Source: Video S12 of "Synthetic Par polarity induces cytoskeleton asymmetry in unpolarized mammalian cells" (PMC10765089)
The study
The authors use designed two-component protein arrays, assembled from outside the cell, to cluster a chosen protein at the cortex of normally unpolarized mouse NIH/3T3 fibroblasts. In rounded cells the arrays gather into a cap, and the authors test what different caps do during division.

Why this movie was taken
It tests LGN, a protein known to act in spindle orientation. The cells stably express GFP-LGN, a transmembrane anti-GFP nanobody construct that links it to the arrays, and the microtubule marker Jupiter-iRFP670. After array assembly, cells were held in mitosis with nocodazole for over 12 h, then imaged live by spinning disk confocal after release. The frames seen show one panel labelled GFP-LGN, displayed in red; the arrays also carry GFP. White lines appear to outline the cells. An arrow marks the synthetic cap. The related figure uses maximum projections. The clock is probably min:s; the scale bar length is not given.

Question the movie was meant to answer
How does a cell with an LGN cap divide relative to the cap, and what happens to the cap material?

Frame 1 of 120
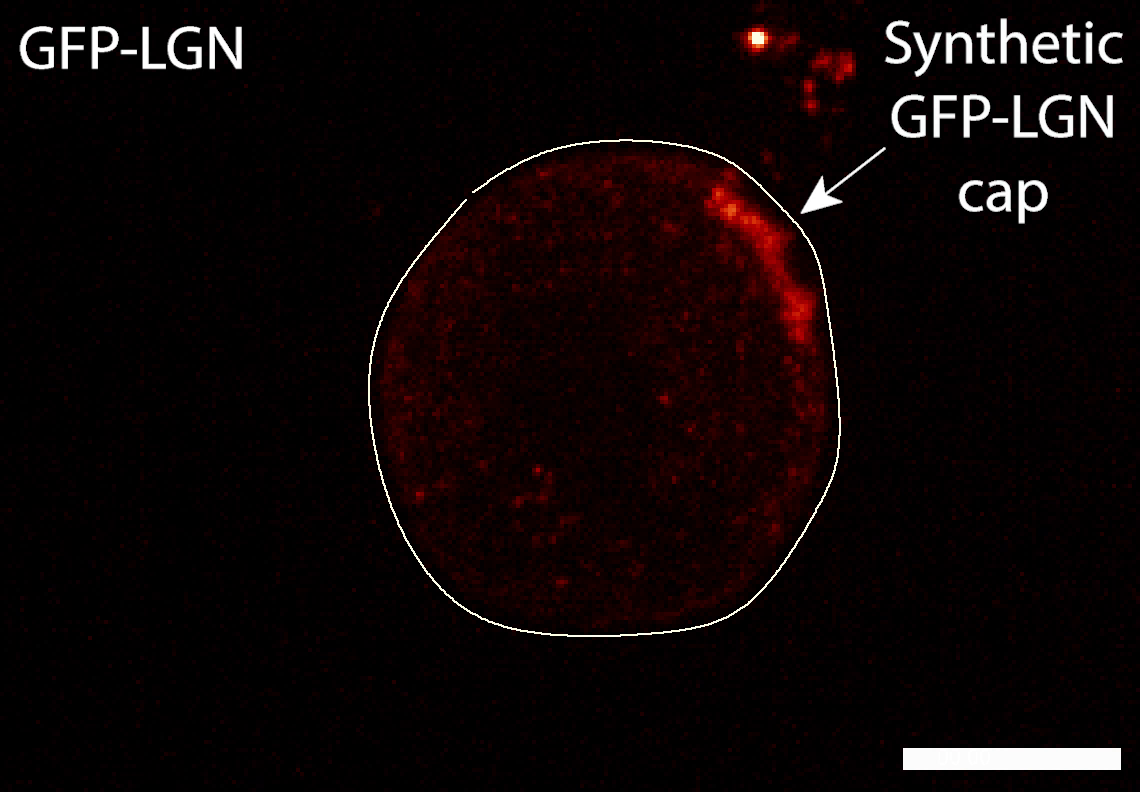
This fibroblast has been given a cortical polarity it normally lacks: GFP-LGN is concentrated in a single cap, covering roughly an eighth of the visible cell edge, while the rest of the cortex and the cytoplasm carry only faint, grainy signal. The anti-GFP nanobody construct spans the membrane and couples the extracellular arrays to LGN inside. Because the arrays also carry GFP, the cap's brightness reports array plus LGN, not LGN alone.

In other dividing cells, Gαi anchors LGN at the membrane, and LGN binds NuMA, which brings in dynein. Dynein held at the cortex pulls on astral microtubules and so turns and positions the spindle. The experiment asks whether one patch of LGN is enough to capture a spindle pole, set the division axis, and pass the cap to one daughter.

The cell is round and undivided, with no furrow, as expected for a cell just out of nocodazole arrest. Its spindle is probably reassembling as microtubules regrow, but the microtubule marker is not shown, so neither the spindle's presence nor its orientation can be read here. The bright clumps outside the cell are probably unattached array material or remnants of it. If LGN pulls a pole toward the cap, the furrow should later form across the axis running through it.

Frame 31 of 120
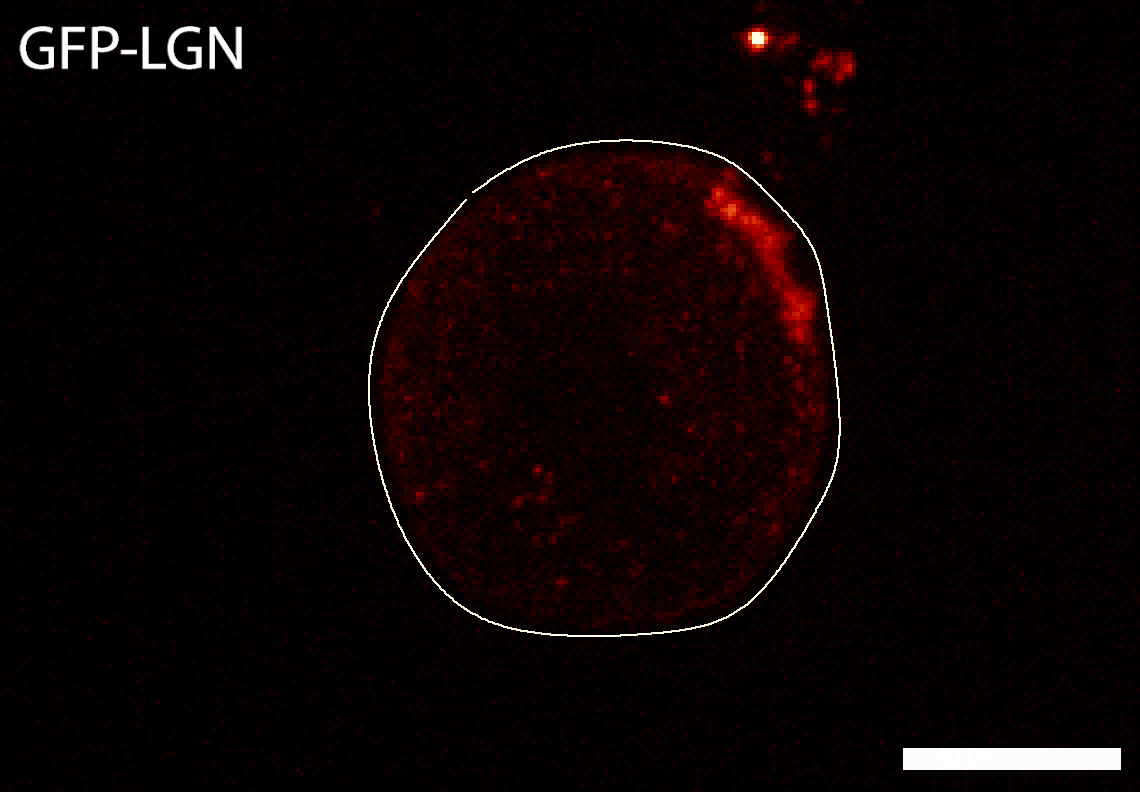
The cell has not measurably changed: it is still round and unfurrowed, and the GFP-LGN cap keeps the same position, extent and brightness. Even the faint cytoplasmic specks and the fine grain of the signal match the earlier frame, which live, diffusing protein would not do. The movie is therefore probably holding a single time point while the cap is labelled, with no biological time passing.

This means the match cannot be taken as evidence that the cap is stable or that the cell is pausing in mitosis. Whether the array holds LGN in place, and whether the spindle turns toward it, remain open until the recording advances.

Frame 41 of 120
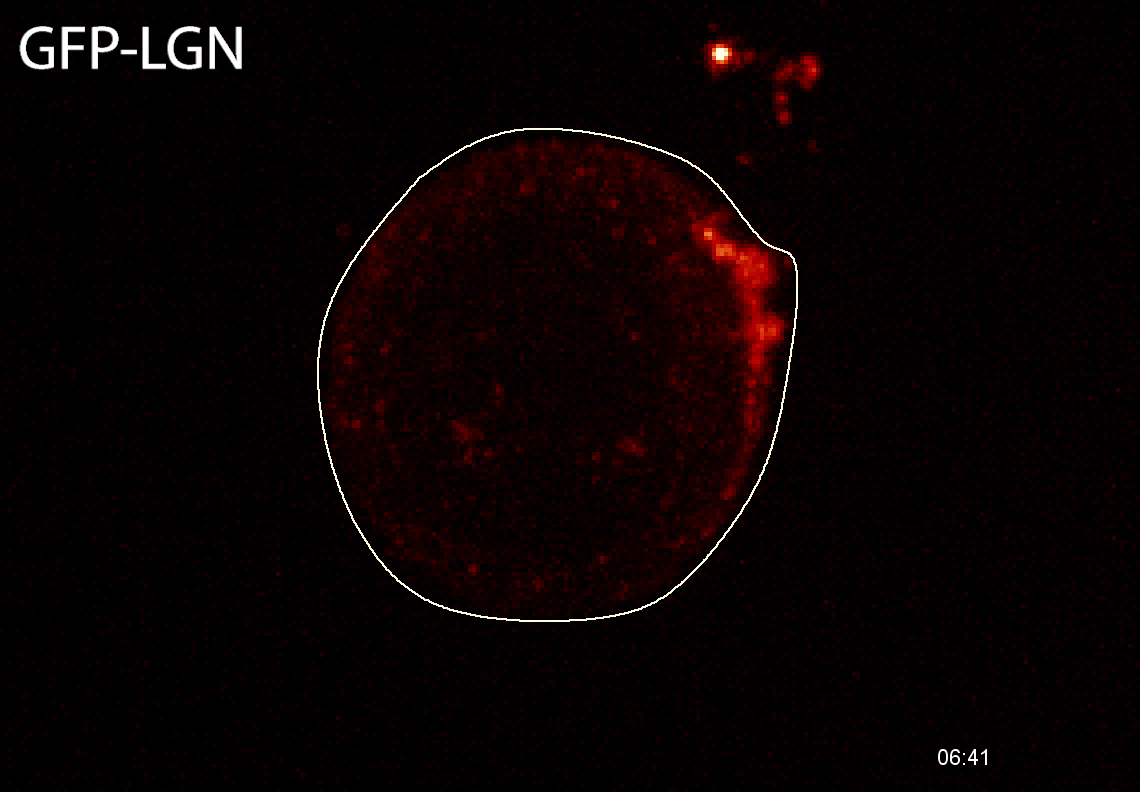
The LGN cap has turned about 20° around the cell as one coherent patch, and the cortex beneath it has started to deform. At 06:41 the recording is running again. The two brightest parts of the cap are still recognisable, its extent along the edge is unchanged, and its summed GFP signal is within about 10% of the start. Array and linked LGN are therefore moving together rather than spreading. The nearby outside clumps shift much less relative to the cell, so this is not just whole-field drift. Cortical flow, rotation of the cell surface or a reaction to astral microtubule pulling could each turn it.

The smooth arc has also become uneven, with two small outward bumps and a bulge in the outline. A small bleb or uneven actomyosin tension could do this; outward bumps alone do not show dynein pulling.

Two faint GFP-LGN clusters now stand out inside the cell, a little over a third of a cell diameter apart. They could be spindle poles, as expected if a bipolar spindle is rebuilding after nocodazole, or vesicles. The line joining them misses the cap's centre direction by nearly 30°. No furrow has formed.

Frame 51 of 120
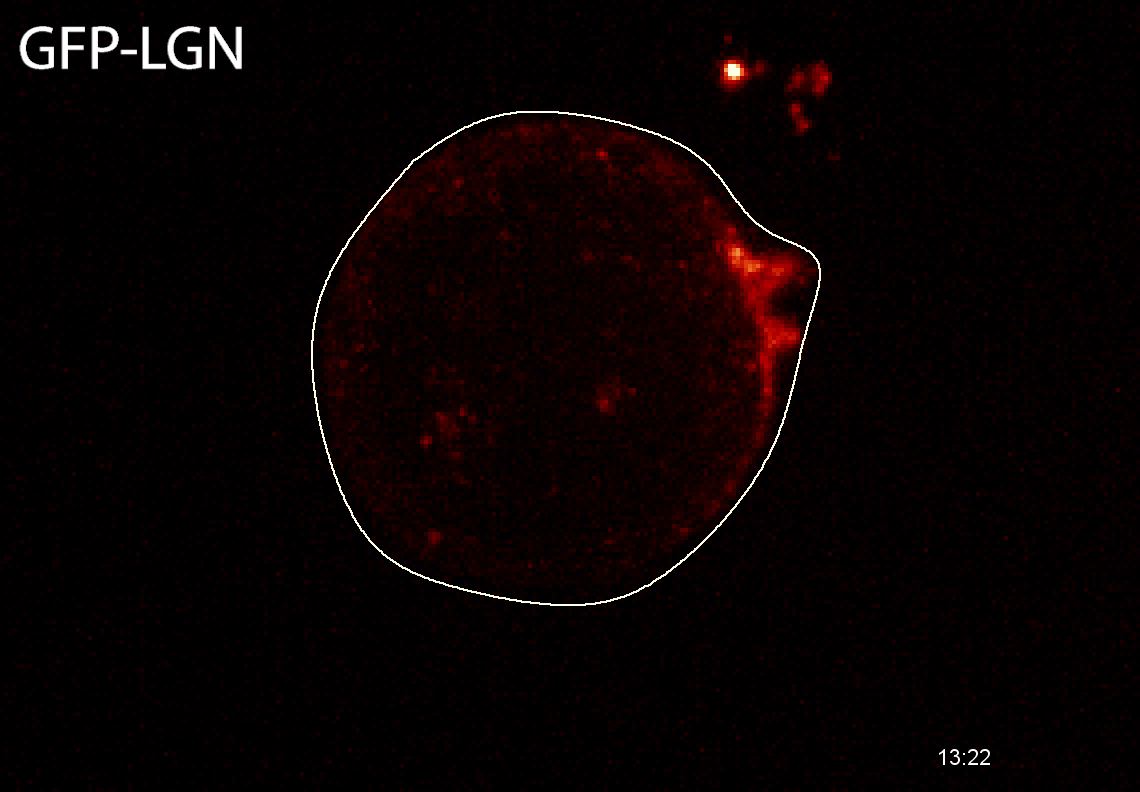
The cortex under the LGN cap is being pushed or drawn outward, and the cap deforms with it instead of dispersing. By 13:22 the two small bumps have become prongs flanking a dim pocket, and the outlined bulge reaches about 14% beyond the cell's typical radius. The prongs may be the walls of a bleb whose tip carries little cap material. Blebs usually come and go quickly, and the cell is seen only once every 6:41, so a new bleb could have replaced the first; but prongs at the same two places in the cap suggest one structure that persists. The indentation beside it has no partner across the cell, so it is not a cytokinetic furrow.

The two faint GFP-LGN clusters persist deep in the cell at much the same spacing. The line joining them has tilted about 13° toward the cap while the cap has turned a little farther toward that line, so the mismatch has dropped from nearly 30° to under 10°, as cortical pulling would predict. LGN's partner NuMA gathers at spindle poles (PMC8047419), and expressed GFP-LGN could follow it there, although endogenous LGN is reported absent from the poles of HeLa cells (PMC6240335). Vesicles carrying internalized GFP arrays could look the same, so spindle capture remains a guess.

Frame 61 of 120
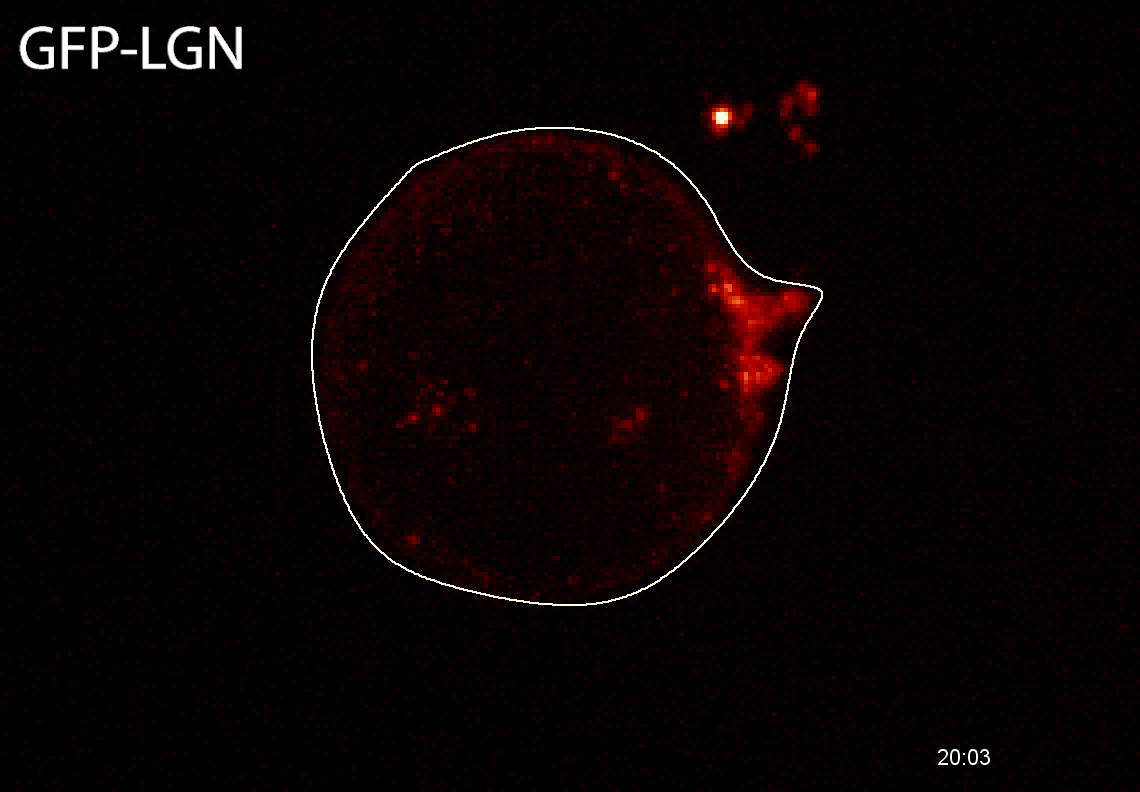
The cap now looks drawn out into a point. By 20:03 the upper prong has lengthened, its signal nearly fills the tapering bulge, and the tip stands about 18% beyond the cell's typical radius. This weakens my bleb reading, because blebs are usually rounded. A tether to the substrate or to outside array material, or stiff array folding the membrane as the cortex contracts, fits a growing point better. GFP-LGN stays confined there: the cap's summed signal is the same as at the start, while the rest of the cell has dimmed by about 30%, so the cap is not dispersing. Bleaching alone should have dimmed both, unless the cap keeps gaining LGN or the dimming is partly a focus change.

The two faint inner clusters sit nearly a quarter farther apart, and the one nearer the cap has moved closer to it. If they are spindle poles, the spindle may be lengthening, shifting capward or tipping into view. The line between them has swung back by about 10°, but the cap has also kept turning toward it, so the two remain within about 15°, closer than at 06:41. Rocking of the spindle or vesicle drift could explain the swing. No paired furrow is visible, so the division axis remains undecided.

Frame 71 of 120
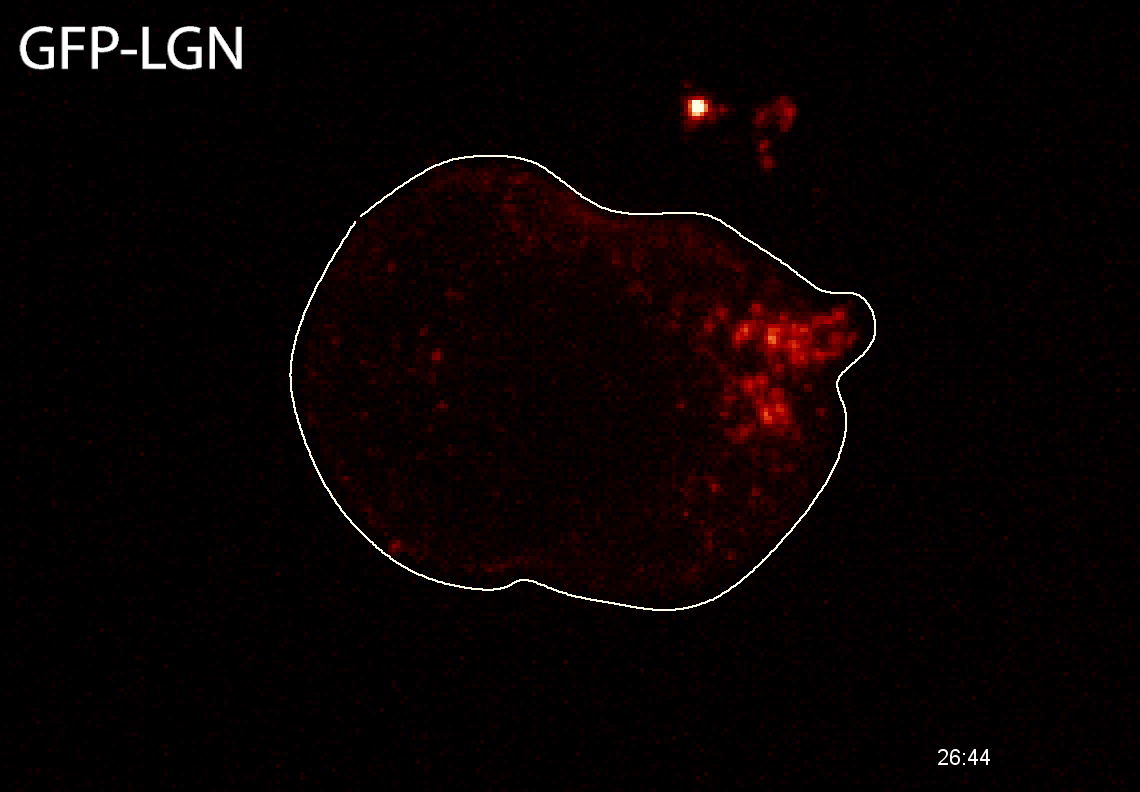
The cell has probably entered anaphase and begun cytokinesis, with the LGN cap on one side of the division plane. By 26:44 it has lengthened along the axis toward the cap, and two indentations now face each other across its middle, a broad one and a shallower notch. This is the first paired furrow; the plane between them lies roughly across the axis through the cap, as expected if LGN-recruited dynein captured a pole. One cell cannot rule out chance alignment, and the spindle is still unseen.

The cap has broken from a continuous band into clusters, some lying farther inside the outline. Membrane folding, internalization of arrays, or tilting in a projected view could each do this. The bulge tip is now rounded, which revives the bleb reading, since polar blebs are common during cytokinesis. The inner cluster near the cap is no longer distinct, so pole movement cannot be followed.

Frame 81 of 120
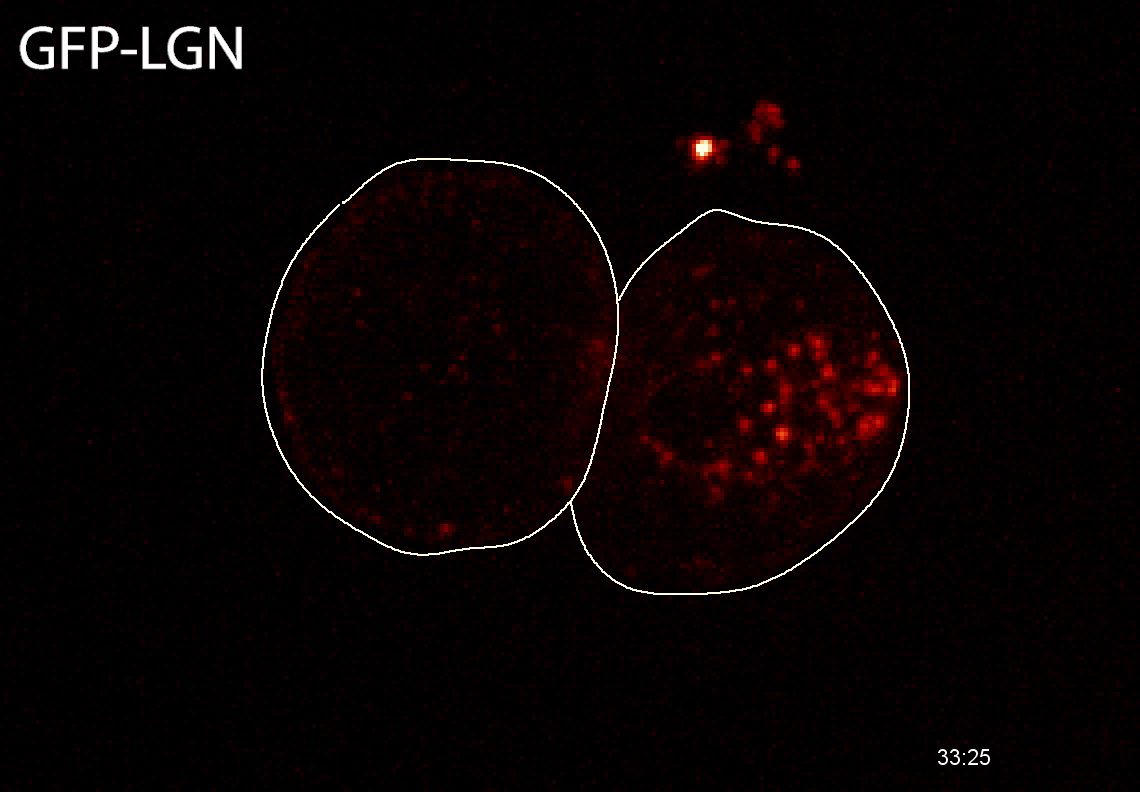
The fibroblast has split into two daughters of similar size, and nearly all of the LGN cap material has gone to one of them. By 33:25 the paired indentations have become a boundary right across the cell, with the remaining cap signal at the pole opposite it. The cap-bearing daughter holds about 97% of the bright clustered signal, although its outlined area is about 15% smaller. The division axis therefore runs close to the cap, as cortical pulling on a spindle pole predicts, though chance alignment remains possible. The outline cannot show whether a thin bridge still joins the daughters.

Within its daughter, the cap has broken up: some GFP-LGN/array clusters stay at the far cortex, while many separate puncta reach toward the boundary. Some skirt a dark, rounded zone that may be the re-forming nucleus. This favours internalization, because clathrin-mediated endocytosis, shut down in early mitosis, is reported to resume in late anaphase (PMC3924242); a projection could also show fragments spread over the cell surface. The other daughter has faint specks and a weak, patchy cortical rim, a little stronger where it touches its sister. The bulge is gone, which weakens my idea of a lasting tether and favours a transient cortical deformation.

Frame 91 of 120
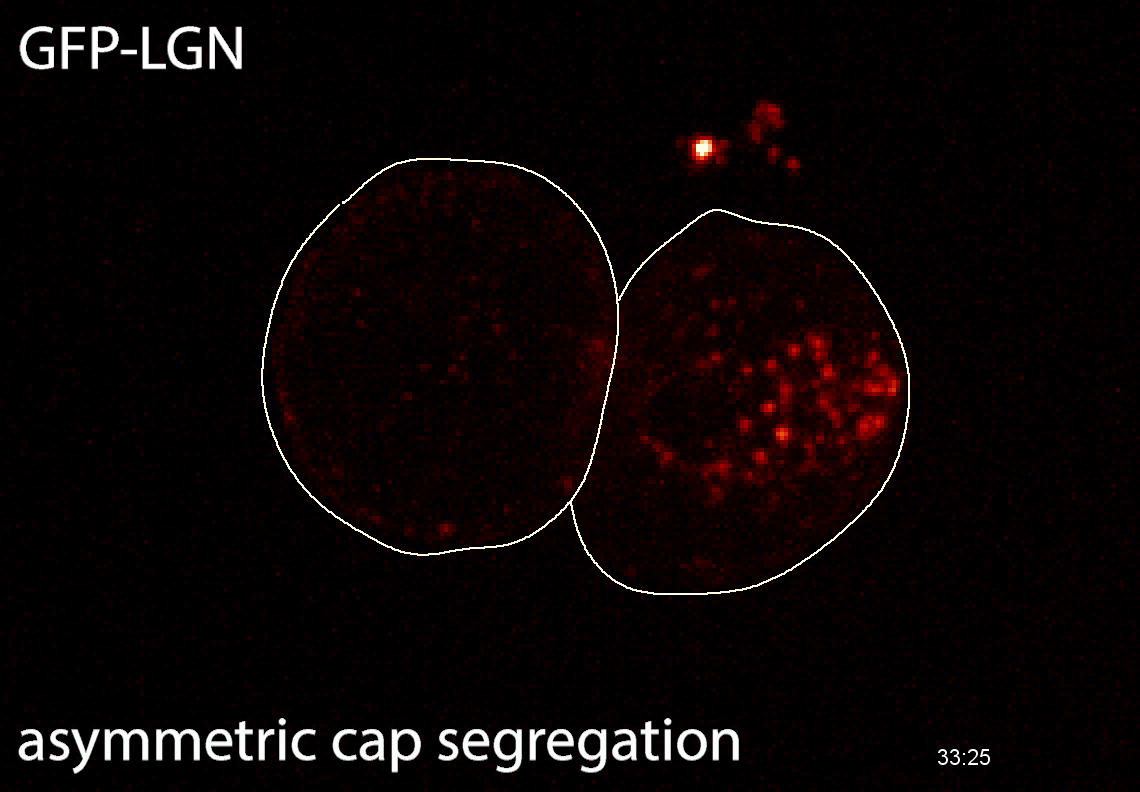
The two daughters have not changed: the clock still reads 33:25 and every GFP-LGN punctum matches the last frame, so the movie is holding its final division state and no biological time has passed. The match therefore says nothing about whether the clusters are now stable or still being internalized.

The authors' added caption, "asymmetric cap segregation", agrees with what the cell shows: the cap lay on one side of the division plane, and one daughter inherited nearly all its clusters. That describes where the material went, not why. Companion movies of Par6, aPKC, kinase-dead aPKC and mInsc caps end with the same caption, so asymmetric inheritance alone is not a signature of LGN; without the spindle, LGN-driven pole capture remains a plausible but unproven cause.

The weak cortical rim of the other daughter is probably GFP-LGN outside the cap. That daughter holds about 3% of the bright clusters but more than a quarter of all displayed cell signal, so the strong asymmetry applies to the clustered array material, and not necessarily to all LGN.

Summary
Extracellular arrays, linked through a transmembrane anti-GFP nanobody, concentrate GFP-LGN in one cortical cap on a normally unpolarized fibroblast. In other cells, cortical LGN recruits NuMA and dynein, which pull on astral microtubules. The movie tests whether one such patch can orient division. It shows six moments 6:41 apart, each held for many frames.

The rounded mitotic cell began with a smooth cap and no furrow (frame 1, with no clock). By 06:41 the cap had turned about 20° around the cell and become uneven, and two faint inner clusters, perhaps spindle poles, stood out. By 20:03 the cortex under the cap was drawn into a point, while the cap's total GFP signal was unchanged and the rest of the cell had dimmed. The inner clusters then lay roughly along the later division axis. By 26:44 the cell had elongated and paired indentations marked a furrow, with the cap fragmenting on one side. By 33:25 there were two daughters of similar size, and about 97% of the bright material was in one, as scattered puncta plus clusters at the pole opposite the boundary.

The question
The cell divides with its axis within about 20° of the LGN cap, so the furrow forms away from the cap and one daughter inherits nearly all the cap material. Frame 71 shows the furrow and frame 81 the inheritance, clearly for this cell. "Cap material" means arrays plus LGN, because both carry GFP; the other daughter keeps faint cortical signal, more than a quarter of the displayed total.

The movie answers only partly whether LGN causes this. Alignment and segregation fit pole capture by cortical dynein, but the spindle is not shown and one cell could align by chance. Companion movies of Par6, aPKC, kinase-dead aPKC and mInsc caps also end with asymmetric segregation, so the outcome is not specific to LGN. None of these is an inert cap, mInsc itself binds LGN, and each is one chosen cell, so frequencies cannot be compared. It also does not show whether the inherited material persists.

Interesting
1. The cap's position shifted around the cell by roughly 30° before furrowing (frames 1 to 61), two thirds of it by 06:41, while the outside clumps shifted only about 10° relative to the cell. The mismatch between the cap and the line joining the inner clusters fell from nearly 30° to about 10°. The cap may move toward the spindle axis, or cap and spindle may turn together, so the spindle need not do all the turning. The shift is clear, its cause is not. Image microtubules and cortical landmarks in 3D, with dynein inhibited.

2. The cortex under the cap formed a point that grew over three successive snapshots to 20:03 and was gone by 33:25. It could reflect repeated blebbing, an outside tether or stiff array folding under tension. The shape is clear, the mechanism a guess. The Par6, aPKC and mInsc cells show no comparable point at the cap, which hints at an LGN effect but rests on one cell each. Compare many caps with and without LGN, with membrane and actin labels and lowered myosin activity.

3. The cap broke into puncta as the cell divided, some skirting a dark zone that may be the new nucleus. A Par6 cap also scattered into puncta across its daughter, so the break-up probably belongs to arrays at mitotic exit and not to LGN. Clathrin-mediated endocytosis is reported to resume in late anaphase (PMC3924242), so internalization is likely, with moderate confidence, because surface fragments could look similar in projection. Quench surface fluorescence, block endocytosis and label endosomes.

